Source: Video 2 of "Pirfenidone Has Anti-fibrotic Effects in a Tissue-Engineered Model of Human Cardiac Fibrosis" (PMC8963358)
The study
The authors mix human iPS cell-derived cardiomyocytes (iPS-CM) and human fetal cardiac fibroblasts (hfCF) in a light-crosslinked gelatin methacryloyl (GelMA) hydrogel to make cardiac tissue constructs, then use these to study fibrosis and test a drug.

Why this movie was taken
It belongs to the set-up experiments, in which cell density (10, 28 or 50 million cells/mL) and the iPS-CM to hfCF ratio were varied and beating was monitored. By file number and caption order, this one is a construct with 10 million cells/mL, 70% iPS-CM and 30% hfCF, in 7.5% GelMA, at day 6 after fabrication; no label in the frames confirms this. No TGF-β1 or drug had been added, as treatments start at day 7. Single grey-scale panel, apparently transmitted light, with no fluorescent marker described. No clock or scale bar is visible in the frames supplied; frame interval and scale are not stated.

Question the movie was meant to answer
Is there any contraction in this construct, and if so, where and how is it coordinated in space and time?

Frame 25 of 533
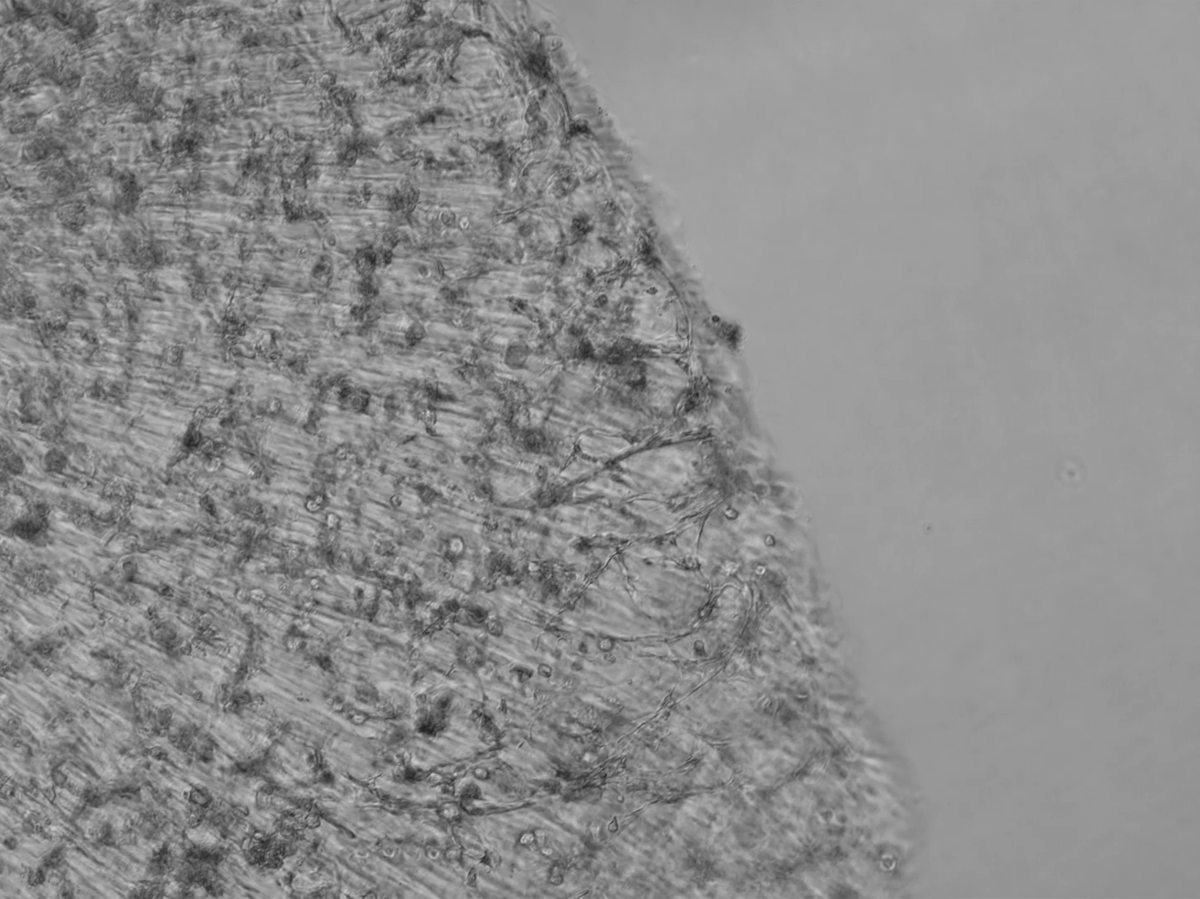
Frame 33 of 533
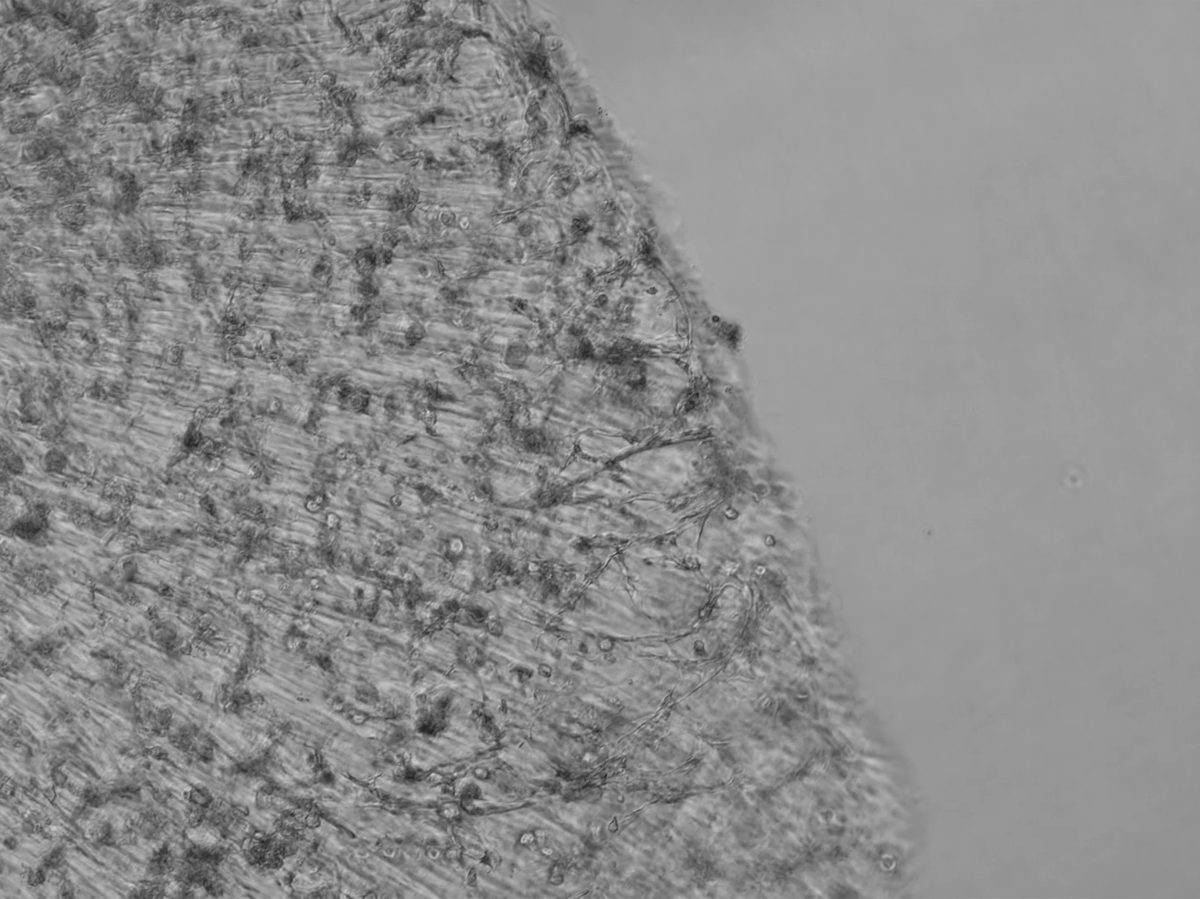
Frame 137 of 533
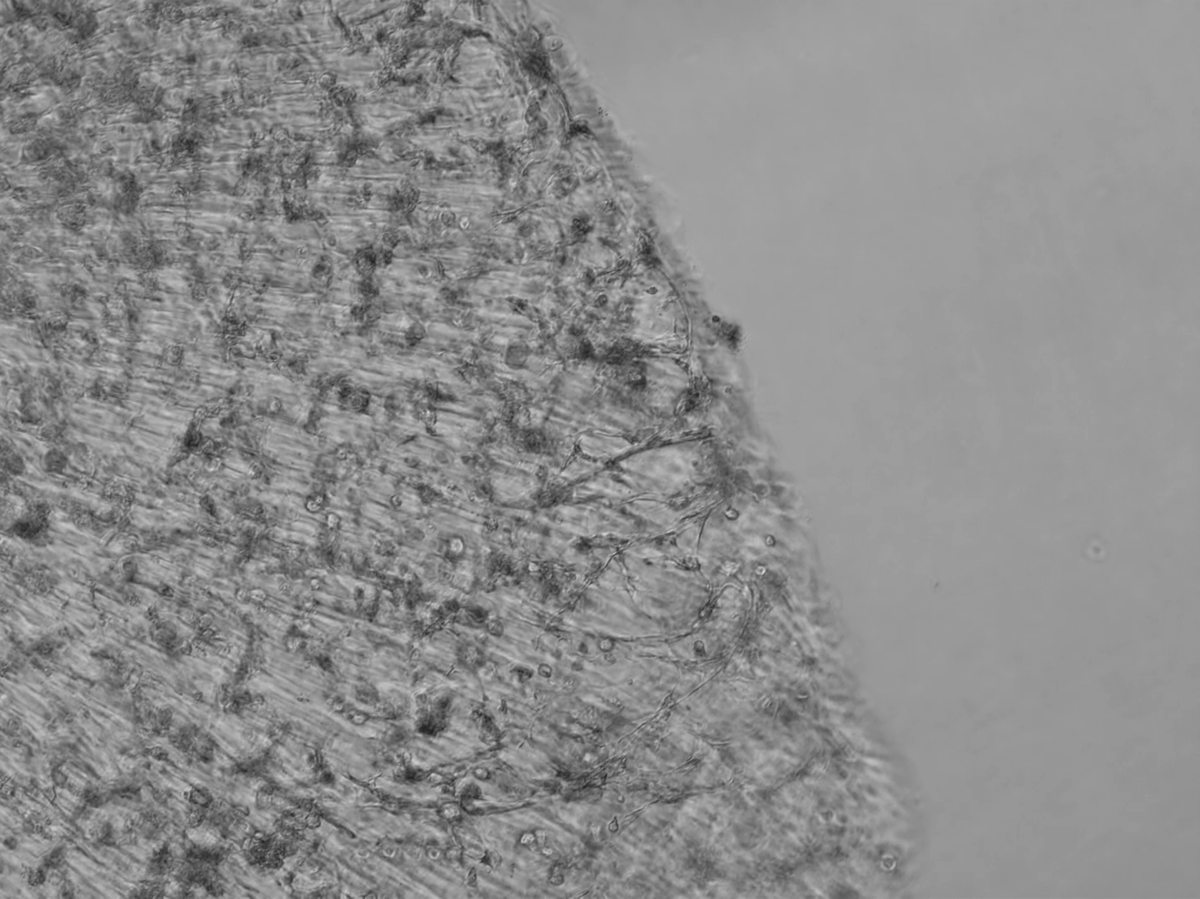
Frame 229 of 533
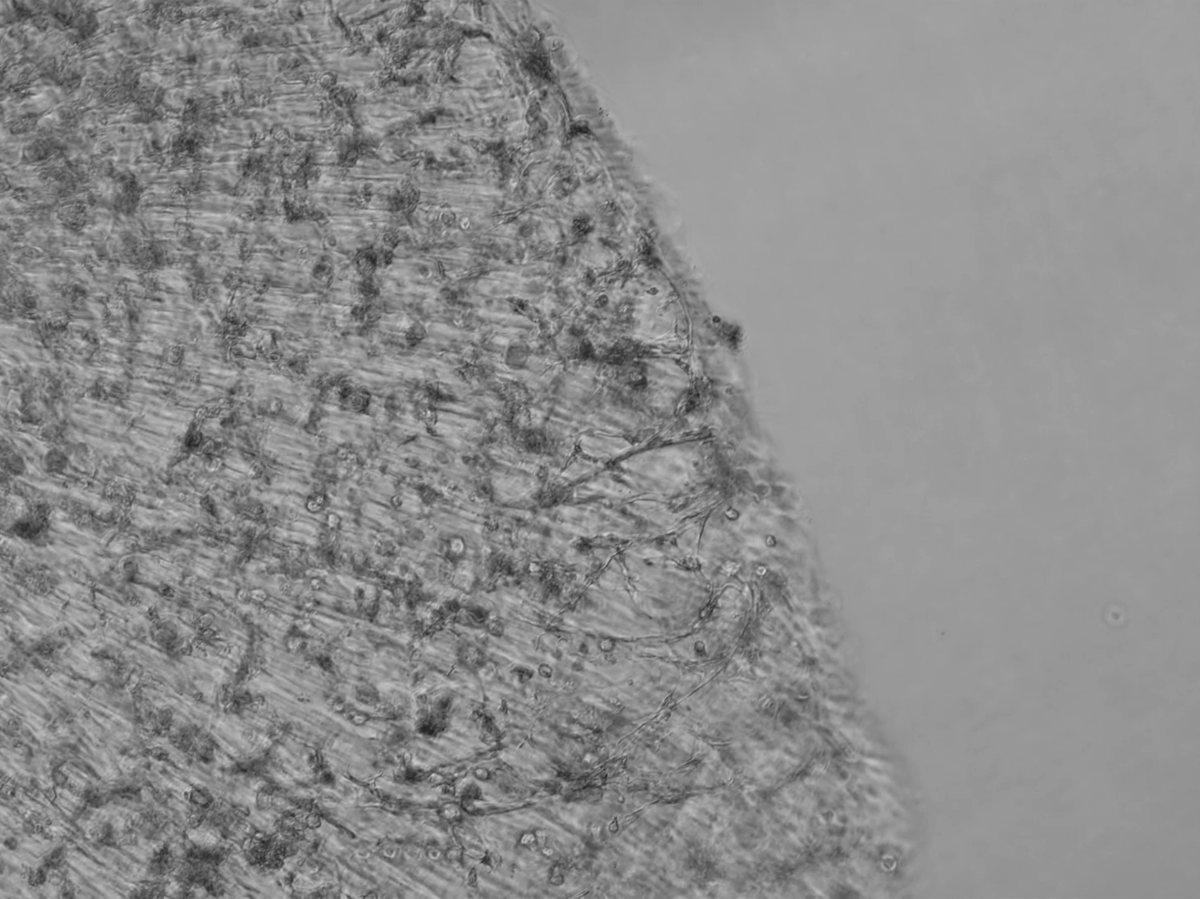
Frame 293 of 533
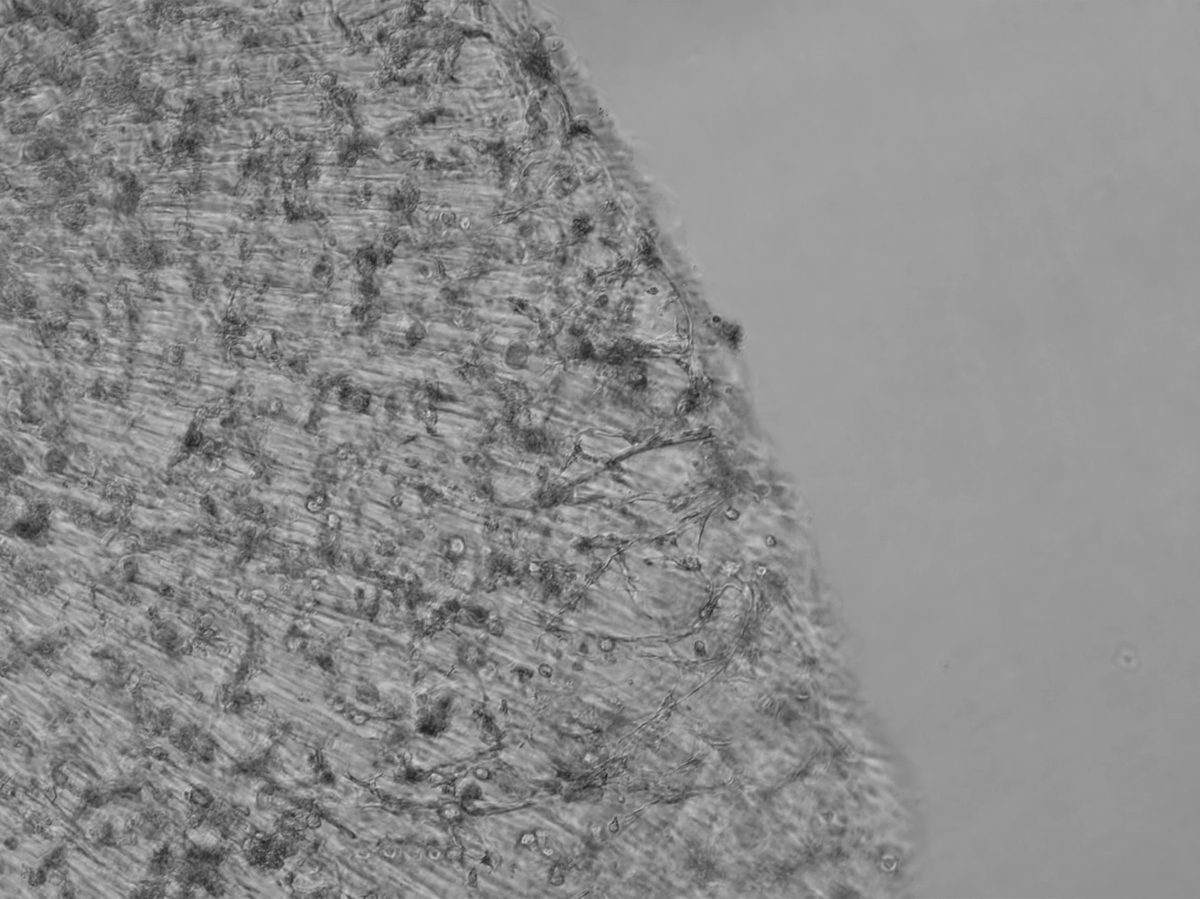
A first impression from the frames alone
One deep pacemaker slows by about a tenth in mid-movie, near its coincidence with another cluster, while the other two hold rate. The recorded beats of the slower deep cluster give intervals of 32, 35, 38, 31, 36, 34 and 33 frames up to about frame 257 (mean about 34). After that they are 38, 37, 39, 37, 36, 38 and 40 (mean about 38). The first deep cluster averages about 31.4 before and 31.5 after, and the marginal group about 32.1 and 32.4 around the same time. The notes treated the three rhythms as fixed clocks sliding past one another, and this weakens that reading for one of them. A change confined to one group argues against stage cooling or a change in frame timing. The change falls close to the beat at which this cluster coincides with the first deep cluster, so a phase-dependent interaction through weak electrical or mechanical coupling is possible. Gradual local decline, such as oxygen or energy shortage deep in the gel or light stress, is simpler. The association with coincidence rests on one event.

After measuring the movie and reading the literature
One beating patch slows slightly, cause unproven
In a sparse heart-tissue gel whose patches beat independently, one of three strong patches lengthened its beat interval by about a tenth during the recording; this could be chance variation or local drift, and no influence of one patch on another is shown.

First, what is missing: no test here shows why the patch slowed. There is one recording of this construct, 14 intervals and no manipulation.

What is seen: the sparse construct contracts as separate patches: a top-left group (A), a gel-edge group (M), a lower deep patch (C), a left-edge patch (L) and two weaker loci. One of the three strong groups slows. C averages 34.1 frames per beat up to frame 255 and 37.8 after; five sub-regions agree. A simulated regular patch sampled the same way never differed between halves by more than 0.63 frame. A (31.2 to 31.3) and M (31.9 to 32.4) hold rate, so a shared change of temperature or camera timing is unlikely.

How unusual is it? A drift describes C slightly better than a step. Shuffled intervals give p 0.01-0.02; allowing for six loci, about 0.15, and 0.08 without the end intervals. I first explained C by strong long-range wander, as published for hiPSC-cardiomyocyte aggregates. The control loci argue against that here: their mean lag-1 correlation is -0.06, where 1/f noise predicts 0.26. With noise they do allow, a step like C's has a 2.6-6.7% chance per locus. One of 11 other loci had a step share as large, close to expectation. Chance across several patches therefore remains the leading reading, at about 65%, not a demonstrated one.

Local decline is next, about 20%. A trend fits, but C's contraction amplitude and width do not change significantly.

Interaction lacks support. C meets A at frame 255, but meets M at 293 without changing rate, and the next crossing with A rests on one final long interval. Dependence on partner phase is not significant. Few beats mean a weak effect could be missed.

L also qualifies 'one group only': about three contractions up to frame 204, then one about every 40 frames, lengthening later. Whether L and C share a cause is untested.

Elsewhere, 0 of 7 loci in Video 1 has a significant step. Videos 3, 4 and 5 beat as one tissue and cannot test it.

The source paper, where read, reports only absence of synchrony at this density; Figure 1C is a yes/no grid. My reading: a confirmed small rate change in one patch, cause unproven, of low interest.

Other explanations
1. Local decline in C (oxygen, energy, light): about 20%. For: a linear trend fits best. Against: C's contraction amplitude (2.38 then 2.40, rho -0.19, p 0.51) and half-width (9.2 then 9.9, rho 0.23, p 0.42) do not change significantly; A and M did not slow. Depth, oxygen and dose unmeasured.

2. Phase-dependent interaction with A or M: about 5%. For: C meets A at frame 255.5 (lag -0.2) and later intervals are longer; after the next crossing (441.7 to 479.1) the mean goes from 37.15 to 39.15, though this rests on one interval of 40.8. Against: C meets M at 293 and keeps rate (37.6, 37.3); the same A phase gives different intervals early and late (0.10: 33.2 and 37.5). Phase dependence with trend removed: A partial R2 0.36, p 0.59 and 0.10; M 0.29, p 0.12 and 0.16. Fourteen intervals cannot exclude a weak effect; a coupling blocker was not used.

3. Regional lower-left event with L: about 7%. For: L changed mode about frame 204, C from about 255, and L's later intervals lengthen (37 to 44). Against: L first sped up; one event.

4. Cooling, frame timing or beat picking: about 3%. Against: even image clock, agreeing sub-regions, small timing floor, A and M steady. A particle in the medium slowed by about 18% near one third of the movie, so flow was not perfectly constant; A and M show no counterpart. Stage temperature unknown.

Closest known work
Nearest opened: PMC6403385 (passages): hiPSC-CM aggregates have long-range correlated beat intervals, exponents near 1. Same: unforced interval variation. Differs: field potentials, single aggregates; the loci here do not show correlation that strong.

PMC12900431 (passages): hiPSC-CM spheroid phase-response curves; spontaneous frequency across six pairs varied by about 18.5% over an hour or more; the cycle re-establishes after a stimulus, perhaps shifted in phase. Differs: imposed stimuli and a much longer time than this movie.

PMC8178324 (passages): mouse and hES cardiomyocyte clusters timed from video differ widely in mean interval and CV. Differs: no rate change within a record in the passages read.

PMC9541716 (passages): murine cultures, DFA about 0.65, abrupt changes of activation origin. PMC8920264 (passages): pacemaker translocations in stem-cell cardiomyocyte monolayers. Both differ: coupled monolayers.

PMC3123623, PMC5797104 (abstracts only): myocyte networks joined by fibroblasts; entrainment by an oscillating probe.

Left as new: only that one of several uncoupled patches in sparse GelMA co-culture shifts by about 11% while neighbours hold, a new setting for a known behaviour.

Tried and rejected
My first account, strong 1/f wander, was tested on 11 control loci and rejected as the general noise model. Spatial ICA mixed slow shape drift with beats. Template timing lost C's last beat. L follows C by about 16-22 frames for four beats, then slips; not tested further. A grid search found no other strong independent group.

